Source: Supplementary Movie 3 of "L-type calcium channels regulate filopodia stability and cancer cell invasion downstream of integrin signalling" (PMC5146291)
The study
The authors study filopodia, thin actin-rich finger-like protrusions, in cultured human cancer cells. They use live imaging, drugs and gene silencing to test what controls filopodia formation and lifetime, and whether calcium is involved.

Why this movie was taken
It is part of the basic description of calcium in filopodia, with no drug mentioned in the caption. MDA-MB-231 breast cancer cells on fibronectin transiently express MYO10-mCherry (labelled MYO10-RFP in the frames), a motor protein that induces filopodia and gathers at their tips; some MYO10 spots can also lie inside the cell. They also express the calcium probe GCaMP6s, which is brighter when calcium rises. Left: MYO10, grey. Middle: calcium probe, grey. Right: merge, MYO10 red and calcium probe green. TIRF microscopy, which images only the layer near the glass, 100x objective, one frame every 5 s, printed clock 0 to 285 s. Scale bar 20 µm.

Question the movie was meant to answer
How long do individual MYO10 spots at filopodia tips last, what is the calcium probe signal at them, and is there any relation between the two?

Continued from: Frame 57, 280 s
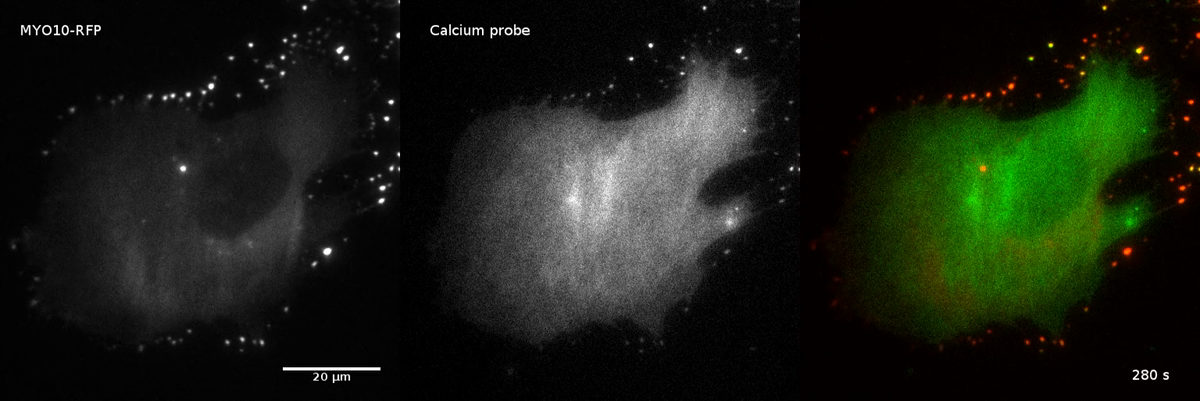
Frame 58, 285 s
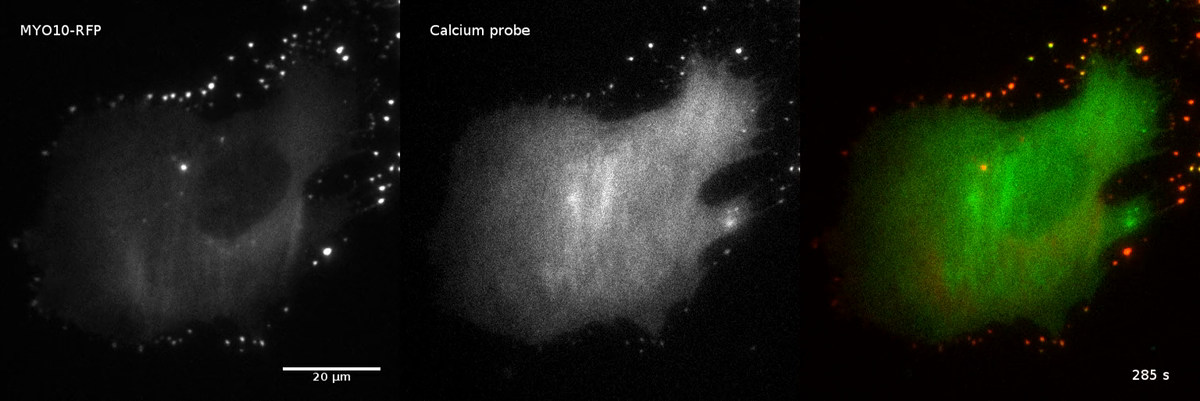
The cell ends the recording without a clear calcium change. GCaMP6s lifts slightly beside the nucleus and in the lower cell body, by no more than the usual flicker between frames, and diffuse MYO10 is steady. One frame cannot show whether this is the foot of another pulse. The two streaks, the compact spot on the outer streak and the probe points in the small protrusion all remain in place.

The filopodia do not change either. The probe-bright pair and most of the probe-weak upper row persist to the end, so their full lifetimes remain unknown, and the joined tip at the nuclear end still holds about five times its starting probe signal. This cell shows that strong probe signal is not required for a long-lived tip; whether calcium lengthens tip life needs many more tips and a manipulation of calcium entry. The intracellular MYO10 spot beside the nucleus keeps its brightness.

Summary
This MDA-MB-231 cell holds many filopodia around its edge, with MYO10 gathered at their tips, while its cytoplasm carries a separate calcium activity. GCaMP6s is already high beside the nucleus at 0 s, then rises irregularly, with peaks near 30, 50–55 and 100 s and weaker ones near 140–145, 210 and 230 s. The early pulses involve much of the cell, and their focus moves between the nuclear flank and the lower cell body. A patch about 7 µm wide more than doubles in the lower cell body at 185 s and is gone by 190 s. The later rises are close to flicker. Repeated release from endoplasmic reticulum followed by pumping is plausible, but the source is unseen, and bleaching may contribute to the slow overall dimming.

Tips do not consistently follow these pulses. Tips along the upper margin and nuclear end mostly last from 0 to 285 s, while those along the far-left edge turn over quickly. The outline holds still over short intervals, but the small protrusion draws back by almost 3 µm over the movie, most of it before 120 s.

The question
The movie answers this partly. Of roughly a hundred MYO10 tip spots followed from the start, about two thirds last to 285 s, so their true lifetimes are longer than the recording; about a quarter are lost within the first minute. At the far-left edge a spot typically lasts about 30–50 s. Leaving the TIRF layer, or two tips joining, can mimic loss.

Probe signal differs among tips. Four beyond the upper margin are strong throughout, while most, including some with strong MYO10, are weak. All 14 tips with the strongest early probe signal last to the end, against about 60% of the rest, so signal and lifetime go together. But tips with more probe also carry more MYO10, and the short-lived tips lie mainly in a few regions, so the movie cannot say that calcium lengthens tip life. Many weak tips last as long, so strong signal is not required. Probe amount at tips is uncontrolled.

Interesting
First, cytoplasmic calcium pulses leave the tips largely unchanged. Tips may set their calcium locally, through channels in their own membrane. I am fairly confident of the weak coupling, less so of the cause, since saturation could hide changes in the brightest tips. Blocking calcium entry or store release separately, with a calcium-insensitive reference probe, would test it.

Second, single tips change probe signal on their own schedule. At the nuclear end, two tips join at 30 s, and the joined tip then gains about five-fold in probe by 155 s and keeps it, with MYO10 nearly steady. Another tip, beside the upper protrusion, rises by about a third for some 40 s and returns. I am confident of the changes. Sustained calcium entry is one explanation; gathering of probe is another, which the same reference probe would separate.

Third, the small protrusion draws back while MYO10 spots beyond it stay almost fixed. Those tips may be adhered to fibronectin; in other work MYO10 helps activate integrins at filopodial tips (PMC8456781). I am sure of the withdrawal and unsure of the anchoring. Imaging membrane and integrin together, then blocking integrin, would test it.

